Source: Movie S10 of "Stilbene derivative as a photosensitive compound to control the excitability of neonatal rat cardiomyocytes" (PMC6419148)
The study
The authors grow confluent layers of heart muscle cells (ventricular cardiomyocytes) from newborn Wistar rats and test how c-TAB, a light-sensitive stilbene compound with trans and cis forms, acts on electrical excitation and on voltage-gated ion channels.

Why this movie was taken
It belongs to a set (S5 to S11) on the cis form, made by UV-irradiating c-TAB before adding it to the cells at 50 µM. The file has only the caption "S10_Movie"; by file order it is most likely the layer after UV irradiation with cis-c-TAB still present, in a series of control, cis-c-TAB, UV and washout. This assignment is not certain. The cells are loaded with Fluo-4, a dye that brightens when calcium rises and is used to follow excitation waves. Single grey-scale panel, seen through a macro-view microscope; the methods give 50 frames per second. No clock or scale bar is visible in the frames supplied, and about half of the frames are duplicates.

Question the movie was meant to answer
What calcium activity, if any, does the cell layer show in this condition, and where?

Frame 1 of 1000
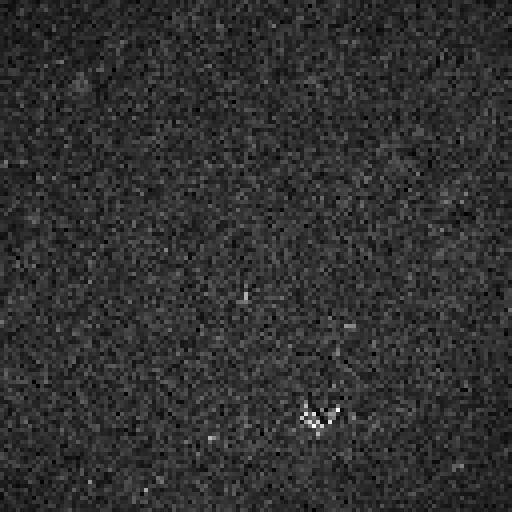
The system is a confluent sheet of neonatal rat ventricular cardiomyocytes, which gap junctions normally couple into one excitable tissue. In such layers, sodium current depolarises a cell and the charge spreads to its neighbours; L-type calcium channels then open and trigger further release from the sarcoplasmic reticulum. Cytosolic calcium rises for a few hundred milliseconds before SERCA and sodium-calcium exchange clear it, so Fluo-4 shows each beat as a bright front followed by a broad, fading band. The experiment asks whether this conduction survives when cis-c-TAB, probably here after UV, acts on the channels. The study tests c-TAB on voltage-gated currents, and losing enough sodium or calcium current would slow, fragment or abolish the wave.

At this instant the layer carries no recognisable wavefront: Fluo-4 signal is low and grainy throughout, without the broad bright band of a propagating transient. That fits either a suppressed layer or a normal one caught between beats, and a single frame cannot separate them. One small V-shaped cluster in the lower part of the sheet is far brighter than its surroundings. It could be a few calcium-loaded or damaged cells, or a fixed bright object left by image processing; only its behaviour over time will show whether it is active.

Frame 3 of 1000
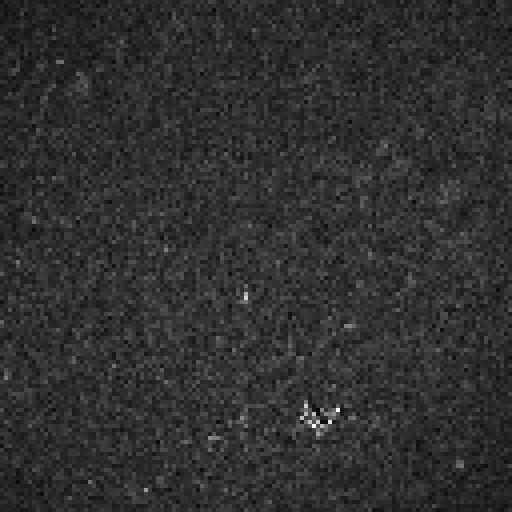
The cardiomyocyte layer stays quiet over this interval: no front enters the sheet and no group of cells shows a coordinated Fluo-4 rise, only pixel flicker without spatial order. Two frames span about 40 ms at most if the file keeps the 50 frames per second of the recording. Calcium usually rises within tens of milliseconds in a newly excited cardiomyocyte, so an active front should have shown as a spreading band. The silence still fits either a rest between beats or block of excitation by the cis form, because the gap between beats can last a second or more.

The V-shaped cluster keeps its outline and brightness, and a few smaller bright spots hold their places too. This slightly favours static sources, such as calcium-overloaded or dye-rich cells or debris, over a pacemaking focus. A calcium transient decays over hundreds of milliseconds, however, so the test is still too short to settle it.

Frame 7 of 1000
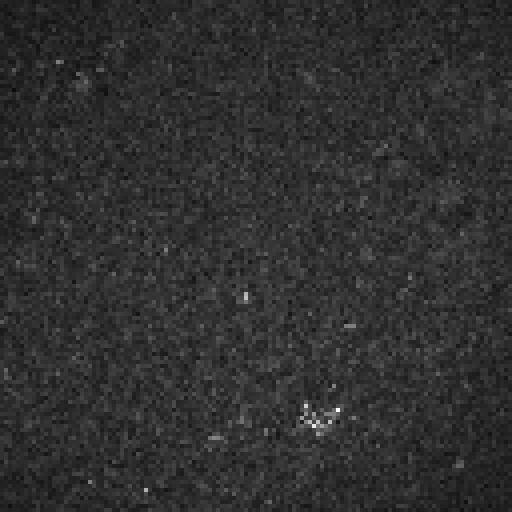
The cardiomyocyte layer remains at rest: no Fluo-4 front enters, and no patch of neighbouring cells brightens together beyond the flicker between frames. The sheet also shows no clear overall fading, so there is no sign that it is still clearing calcium from a beat just before the recording began. It looks more like a layer at diastolic calcium, although a weak tail could hide in the noise. At most about 120 ms have passed since the start, still far less than a normal pause between beats, so block by the cis form remains unproven.

The V-shaped cluster and the smaller spots stay in place and recruit no neighbours. The dark gaps within the V become fainter while its bright points persist, which looks more like noise or image processing than calcium release. These sites are therefore probably static, and nothing yet suggests that they pace the tissue.

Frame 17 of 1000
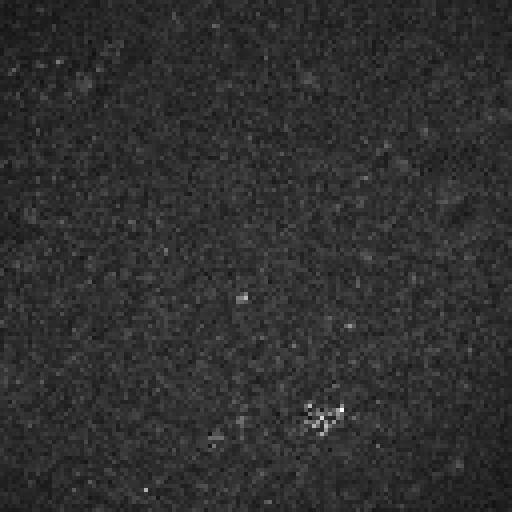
The cardiomyocyte layer still fires no wave: Fluo-4 shows no front and no wide group of neighbouring cells rising together. The sheet as a whole is slightly dimmer than before, by just under 1%. If that is real, the cells could be clearing the last calcium from a beat before the recording, through SERCA and sodium-calcium exchange. That would soften my earlier statement that the layer was already at diastolic calcium, but the change is close to the noise. At most about 320 ms have passed since the start, so silence still does not demonstrate block by the cis form.

Small sites are nevertheless active. The compact spot above the V-shaped cluster roughly doubles its signal over these 0.2 s, spreading across a few adjoining points, while a point near the lower edge passes a small peak and starts to fade. The rest of the sheet does not shift, so a slow local calcium rise explains the compact spot better than movement. Neither site recruits the wider sheet. The V-shaped cluster rearranges its internal pattern while its total brightness holds, and still looks passive.

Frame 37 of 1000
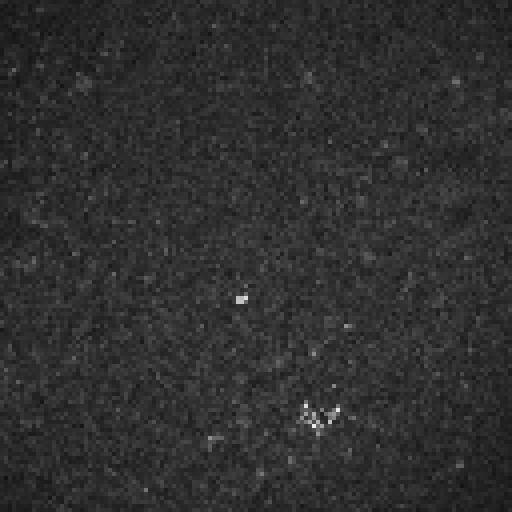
The cardiomyocyte layer still fires no wave, but several isolated sites are now raising calcium-like signals of their own. Across roughly 0.7 s at most since the start, Fluo-4 shows no front, and the sheet does not dim further, which weakens my suggestion that the cells were finishing calcium clearance; most are more likely at diastolic calcium. The silence is now long enough to argue against rapid beating or a continuously circulating wave, but a slow rhythm could still pause this long, so block by the cis form is not shown.

The compact spot doubles in brightness again without spreading. Its total signal grows and the sheet around it does not move, so this is probably a slow local calcium rise rather than drift passing light between neighbouring points. A point below the V-shaped cluster, another above it and one near the far edge begin to brighten separately, while the lower-edge point loses about half its signal. A conducted beat would have raised them together within tens of milliseconds to a second of ordered spread; these sites keep their own times and excite no visible neighbours.

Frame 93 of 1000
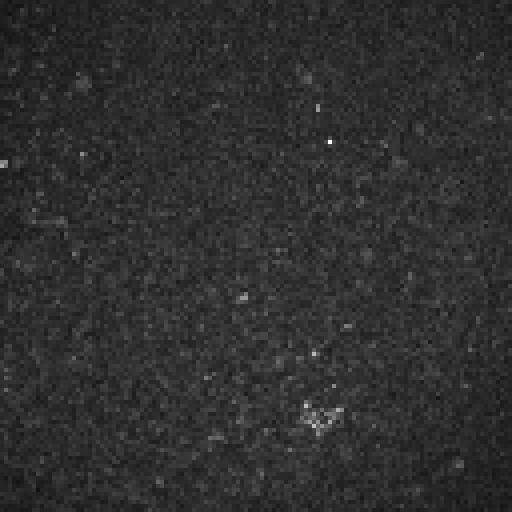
Individual cardiomyocytes now raise calcium one at a time, while the sheet as a whole still fires no wave. Over at most about 1.1 s, a spot just above the V-shaped cluster brightens, stays bright and then fades. Another below the cluster rises slightly later and fades sooner, while one in the upper sheet lights up and stays bright. A spot at the edge comes on late. None spreads to neighbouring cells, and their order follows no path, so this is not conduction.

These signals outlast calcium sparks, which last tens of milliseconds. They are probably spontaneous sarcoplasmic reticulum release, perhaps as waves within single cells, that fails to excite the coupled sheet. Reduced sodium or calcium current could explain that failure, but well-coupled neighbours can also absorb such a small current.

The compact spot fades steadily, so its earlier brightening now looks more like a slow calcium event than drift. The V-shaped cluster only shifts its internal pattern and still appears passive.

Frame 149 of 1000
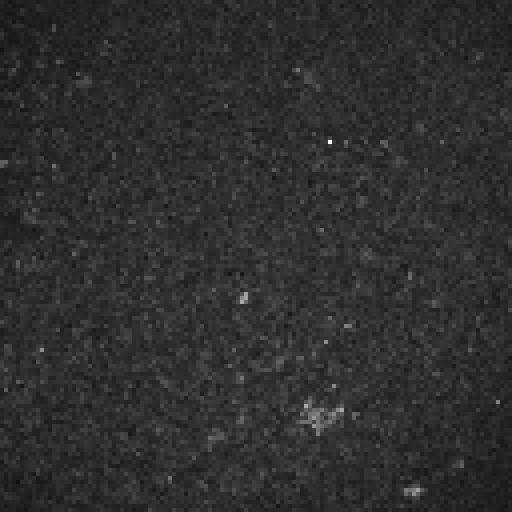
Single cardiomyocytes keep cycling calcium on their own while the sheet stays unexcited. At one edge of the lower sheet, a new Fluo-4 patch builds over roughly 0.2-0.4 s and is brightest now. That is slower than the tens of milliseconds expected when an action potential synchronises release, so it is probably a calcium wave crossing a cell or small cell group. Meanwhile the upper-sheet spot fades out, the opposite edge spot dims, and a thin streak near it disappears. Above the V-shaped cluster, one spot fades as another appears a few pixels away, perhaps release moving along one cell, though two independent sites would look similar.

No event recruits the wider sheet. Close to 3 s of silence at most makes an ordinary pause less likely and favours suppressed excitability, although an unpaced quiescent layer remains possible. Sarcoplasmic reticulum release probably persists even without conduction. The compact spot persists and only redistributes between pixels, so the earlier claim of steady fading was too strong.

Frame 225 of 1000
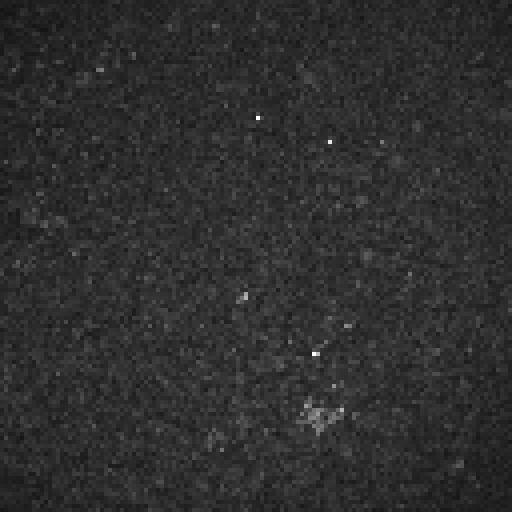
Single cardiomyocytes keep releasing calcium out of step with one another, and the sheet still conducts nothing. The Fluo-4 patch at the lower edge stays bright briefly, then fades away within about 0.8 s at most, as expected when SERCA and sodium-calcium exchange clear a transient. This confirms an active event, slow in both rise and fall. Above the V-shaped cluster, one site brightens, peaks and dims before a second lights up a few cell-sized points away. With no advancing signal joining them, independent sites now seem likelier than the release moving along one cell that I suggested earlier.

That second site is the same one that fired near the start, so it has now signalled twice, about 3.4 s apart at most. A source that falls silent and fires again in place suggests a sarcoplasmic reticulum store that refills through SERCA and releases again. Another point switches on in the upper sheet and stays bright for the rest of the interval.

None of these events recruits its neighbours. About 4.5 s at most without a wave strengthens the case for suppressed excitability, probably through reduced sodium or calcium current, though a quiescent layer without a pacemaker would look alike. The V-shaped cluster remains passive.

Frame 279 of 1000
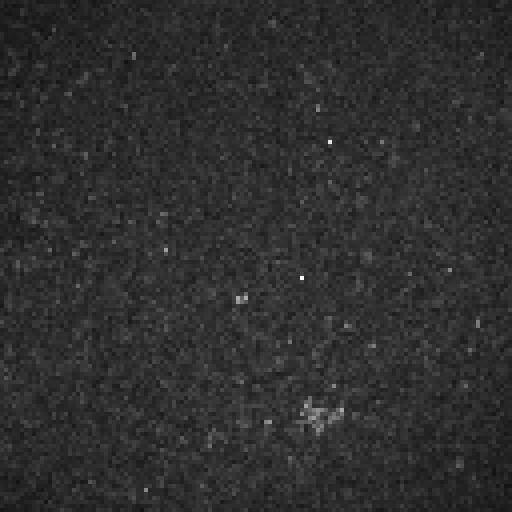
Single cardiomyocytes continue to release and clear calcium independently, and the sheet still conducts no wave. The second site above the V-shaped cluster, which I described as staying on, fades within about 0.5 s at most, as expected if SERCA and sodium-calcium exchange are clearing a local release. One bright point in the upper sheet dims over a similar time, while another stays equally bright throughout. The graded fade favours a cell's calcium signal over a blinking pixel; the unchanging point could be a calcium-overloaded cell or a sensor defect.

New activity starts elsewhere: a small spot comes on beside the V-shaped cluster and persists, and a point in the middle of the sheet rises late and is brightest now. No signal travels between these sites, and no neighbours join in. After at most about 5.6 s, the pattern still suggests spontaneous sarcoplasmic reticulum release without tissue excitation, probably because channel currents are reduced, though an unpaced quiescent sheet could look the same.

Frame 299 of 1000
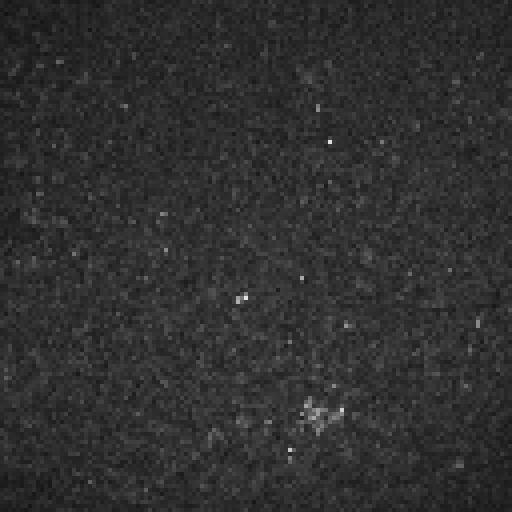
A faint, diffuse brightening comes up over much of the cardiomyocyte sheet, the first change in this recording to involve a wide area. Over about 0.3 s the mean signal rises by roughly 3%, first evident in the lower half and at one side edge. It does not look like a conducted beat: the separate regions rise within about 0.2 s of each other and individual cells do not light up within it. A weak, nearly synchronous calcium rise is possible, but stray light or a change of focus or fluid above the cells would also give a smooth glow.

Single sites keep their own schedule through it. The mid-sheet point that had just come on holds its peak and then dims in place, presumably as SERCA and sodium-calcium exchange clear a local release. Below the V-shaped cluster, two points close together light in sequence, the far one about 0.4 s before the one nearer the cluster. The far one also led when this pair was active near the start. The spot between them stays dark, so two linked neighbouring cells fit at least as well as one wave crossing a single cell.

The compact spot and one tip of the V-shaped cluster brighten a little. The sheet does not shift, so small local calcium rises are possible.

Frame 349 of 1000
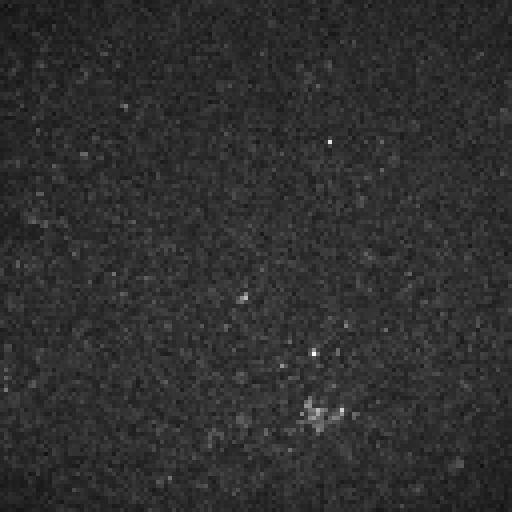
The diffuse glow over the cardiomyocyte sheet peaks and subsides, and no conducted wave follows it. Mean signal is highest about 0.4 s into this interval, almost 5% above its earlier level and about 16% in one lower corner, then fades over the next 0.5 s, lingering in that corner. Its parts peak almost together and it stays smooth. In companion recordings that do conduct, the front crosses the field over more than a second as a band of separately bright, cell-sized points. The glow is therefore more likely stray light, focus or fluid movement than an action potential, though a weak regional calcium rise cannot be excluded.

Local sites turn over without shared timing. Below the V-shaped cluster the far point fades about 0.4 s before the near one, matching their order of onset. Above the cluster a fainter point appears, then the site that has fired twice before brightens again, with no signal advancing between them.

These events last several tenths of a second and recur in the same places, whereas noise in quiet parts of the sheet loses its memory within about 0.2 s. Averaged noise therefore explains them poorly. The steady upper-sheet point lit up only after about a second of recording and has dimmed slightly since; it could be an overloaded cell or an artefact.

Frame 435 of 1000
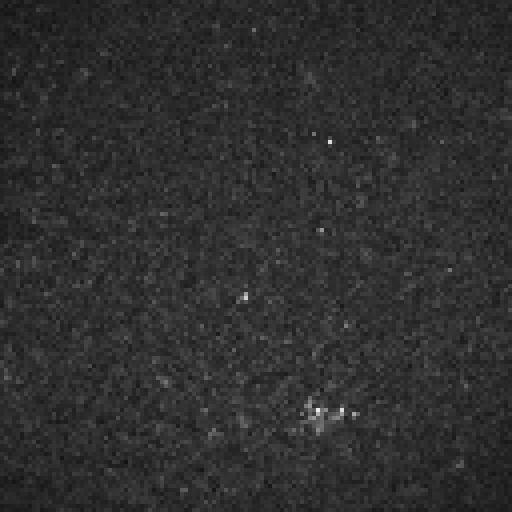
The cardiomyocyte layer still conducts no wave after about 8.7 s at most, and its activity is again confined to isolated sites, with only a faint remnant of the earlier glow in the lower corner. The bright site above the V-shaped cluster, in its third firing, holds its Fluo-4 signal for about 0.7 s at most, briefly widening to two neighbouring points. It then loses most of its signal within roughly 0.3 s, and the remainder disappears more slowly. Falling steeply and then tailing off suits a local release cleared by SERCA and sodium-calcium exchange. Its return every 2.6-3.4 s at most suits a store that refills and releases again.

As that site goes dark, a mid-sheet point that also lit up a few seconds ago rises again, and others come on near the edges; nothing travels between them. One point inside the V-shaped cluster brightens and stays bright while the outline holds, perhaps a small calcium rise in one cell. Even the strongest release here fails to excite its neighbours. Reduced sodium or calcium current probably contributes, but coupled resting cells can also absorb such a small current.

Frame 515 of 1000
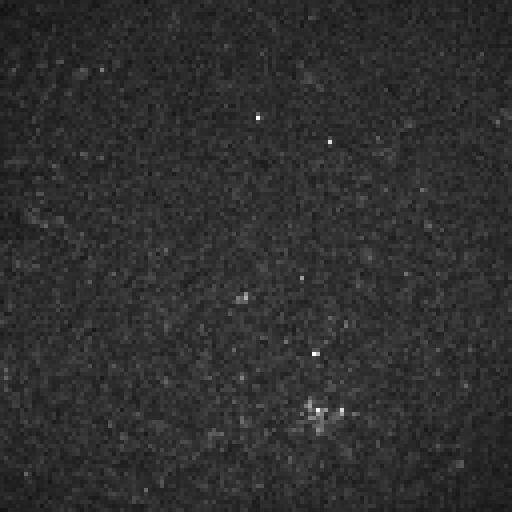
The cardiomyocyte sheet still conducts no wave after about 10.3 s at most, while single sites turn calcium over at unrelated times. The mid-sheet point dies away over roughly 0.5-0.8 s. The spot flanking the V-shaped cluster brightens for about a second, then falls back to its earlier dim level, so its persistence did not mean it was static. Above the cluster, the site that has fired three times before starts again and within about 0.25 s is the brightest nearby; a point in the upper sheet that was active some 6 s ago also returns and stays on. These two onsets nearly coincide, but no signal travels between them and the intervening cells stay dark. When both were last active the upper point led by about 0.4 s, so chance is likelier than conduction.

The compact spot more than doubles its total signal and then begins to dim, a slow pulse that looks more like local calcium release and clearance than movement, because the sheet around it stays still. Scattered, repeating release from refilled sarcoplasmic reticulum would explain these events. The absence of a wave fits suppressed excitability, but an unpaced layer would look the same.

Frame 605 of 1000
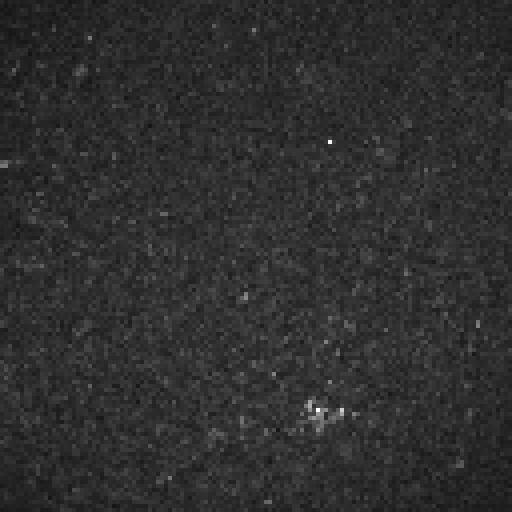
Local calcium-like events keep ending and restarting, mostly at sites already used, while the cardiomyocyte sheet conducts no wave after about 12 s at most. The bright site above the V-shaped cluster, the upper-sheet point and a mid-sheet point that brightens late all lose most of their Fluo-4 signal at nearly the same time, over about 0.3-0.6 s. SERCA and sodium-calcium exchange could clear each one. Their near-simultaneous decay is probably chance: the mid-sheet point started later than the other two, the three are far apart, and the cells between stay dark.

Below the cluster, the pair of points fires for a third time, again with the far one leading, here by about 0.3 s, and fades in the same order over about 1 s. A lag that repeats shows a local link between these two sites, too slow for action-potential conduction between adjacent cells. A patch at the sheet's edge that was active several seconds into the recording comes on again. The compact spot wavers and dims; the V-shaped cluster holds steady. Suppressed excitability still fits, though an unpaced sheet would look alike.

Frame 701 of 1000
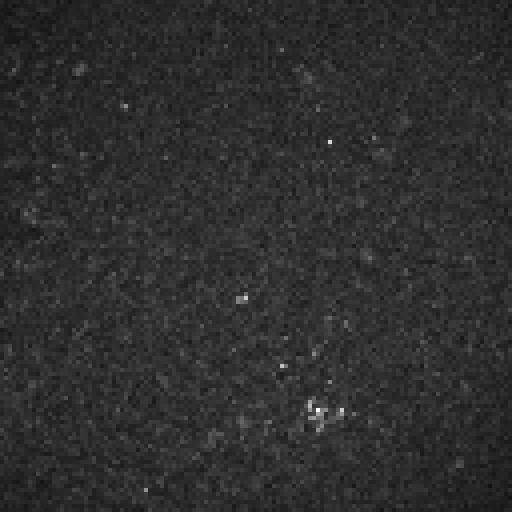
Local calcium-like signals again appear and clear at separate sites, while the cardiomyocyte sheet conducts no wave after about 14 s at most. Above the V-shaped cluster, the recurrent site fires for the fifth time: it rises over about 0.3-0.6 s, widens to two neighbouring points, holds briefly and has largely faded by the end, consistent with slow sarcoplasmic reticulum release followed by SERCA and sodium-calcium exchange clearance. As it fades, another point that has been active before lights up a short distance away; the cells between stay dark and the two have not kept a fixed delay, so this looks like independent release rather than conduction.

The compact spot brightens strongly, dips and brightens again, so its earlier dimming was not a lasting decline. Its total signal more than doubles while the sheet stays still, which favours a fluctuating local calcium signal over light merely shifting position. Three upper-sheet points come on in staggered fashion, and two dim while the third persists. This staggering makes a common trigger less likely. Even the brightest event recruits no neighbours, which fits suppressed excitability or an unpaced sheet.

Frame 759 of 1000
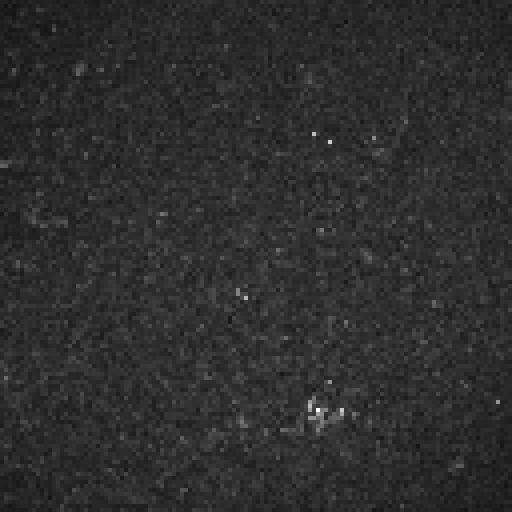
The cardiomyocyte sheet still conducts no wave after about 15 s at most, while isolated calcium-like events end and begin elsewhere. The site that lit up above the V-shaped cluster stays bright for about 0.2 s, then fades within another 0.4-0.6 s, as SERCA and sodium-calcium exchange would allow. Distant points in the upper and lower sheet fade over a similar period with nothing travelling between them. Similar decay times at unconnected sites are expected if each cell clears calcium with the same pumps.

The compact spot loses more than half its signal over roughly 0.8 s and then partly rebrightens in a different pattern, so its recent rise was not sustained. Because the sheet and the V-shaped cluster do not move with it, fluctuating calcium in one or a few cells explains this better than movement. A mid-sheet point fires for the third time, about 6 s after its second, and begins to dim, and another comes on beside the steady upper-sheet point, where a signal has appeared twice before. Neither recruits neighbours, which still fits suppressed excitability or an unpaced layer.

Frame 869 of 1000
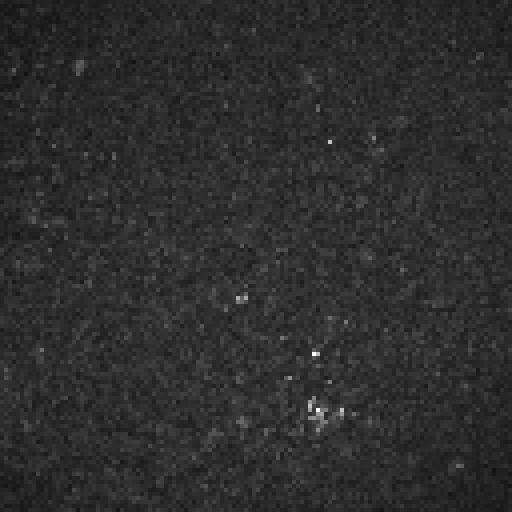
Isolated calcium-like signals continue to recur without exciting the cardiomyocyte sheet, which has conducted no wave for about 17 s at most. An upper-sheet point comes on for the third time within 0.4 s, holds and is gone about 0.7 s later, just as a neighbouring point fades. The pair of points below the V-shaped cluster then fires again, the far one about 0.2 s ahead, and fades over roughly 0.7 s. Finally, the recurrent site above the cluster comes on within 0.4 s and is brightest now. The intervening cells stay dark, so these look like separate sarcoplasmic reticulum releases, each cleared by SERCA and sodium-calcium exchange.

The sheet-edge patch, dark for about 2 s since its last event, lights up again, stays bright for under a second and disappears. It is therefore a repeating transient rather than sustained calcium loading. The compact spot pulses once more, nearly doubling and falling back over about 1.5 s while the V-shaped cluster holds steady, which favours a slow local calcium signal over movement. Suppressed excitability and an unpaced sheet both still fit.

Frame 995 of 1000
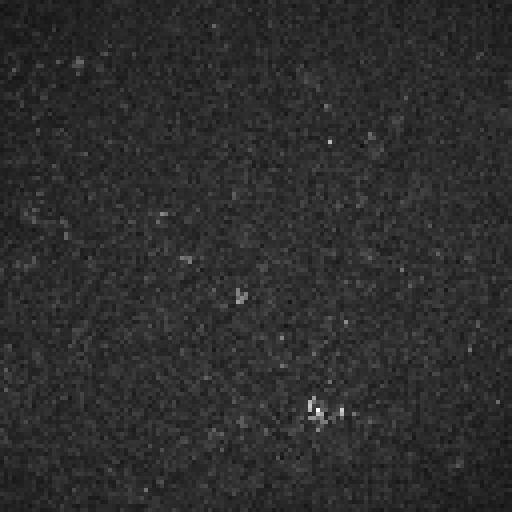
One site above the V-shaped cluster fires its sixth and seventh signals while the cardiomyocyte sheet conducts no wave to the end, about 20 s at most. Its Fluo-4 signal nearly vanishes within about 0.8 s, returns 0.4 s later, then fades again. Earlier firings were about 2.6-4.5 s apart at most; this last pair is only about 1.2 s apart, and the second is weaker, as expected if the sarcoplasmic reticulum store had been only partly refilled by SERCA. The long series makes a real local source much likelier than a flickering artefact.

Elsewhere, a mid-sheet point that has fired before comes and goes within about 0.8 s, and others rise late near the sheet's edges. Two faint patches appear one after the other beyond the compact spot, which dims and then broadens; this order does not run outward from the spot, so it is not conduction.

Over the whole recording, the layer shows scattered, repeating local signals and one diffuse brightening about a third of the way through, but no conducted wave. Companion recordings of the same set show waves every few seconds, so this silence is unusual. It fits current block by cis-c-TAB, but pacing and condition are not visible here, so simple quiescence cannot be excluded.

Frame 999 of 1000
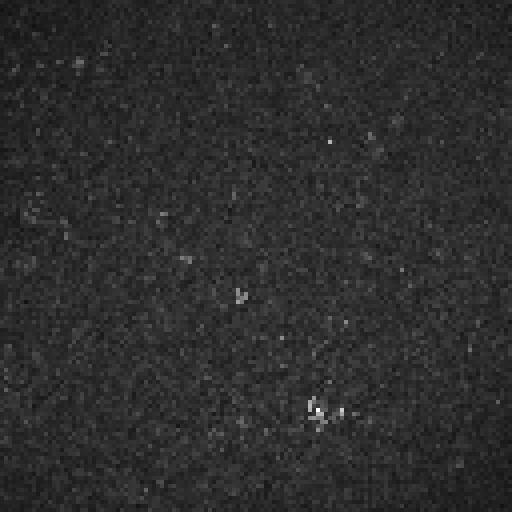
The cardiomyocyte sheet ends the recording unexcited: in these last 80 ms or less, no Fluo-4 front enters and no neighbouring cells brighten together. The V-shaped cluster, the compact spot and the steady upper-sheet point keep their patterns. A few faint points near the sheet's edge and in the upper sheet dim slightly, which could be calcium clearance but is hardly more than the flicker between frames.

Without a scale bar, each smallest bright point could be one cardiomyocyte or a few, so my single-cell wording is an interpretation. In companion recordings, conducted waves consist of points of the same size, which at least makes them plausible cellular signals. The firmer result is that no propagated wave appears in about 20 s at most, although local sites fired repeatedly. That would fit cis-c-TAB, if present, still suppressing sodium or calcium current, but the frames do not show whether the sheet was paced, so they cannot by themselves separate blocked excitation from simple quiescence.

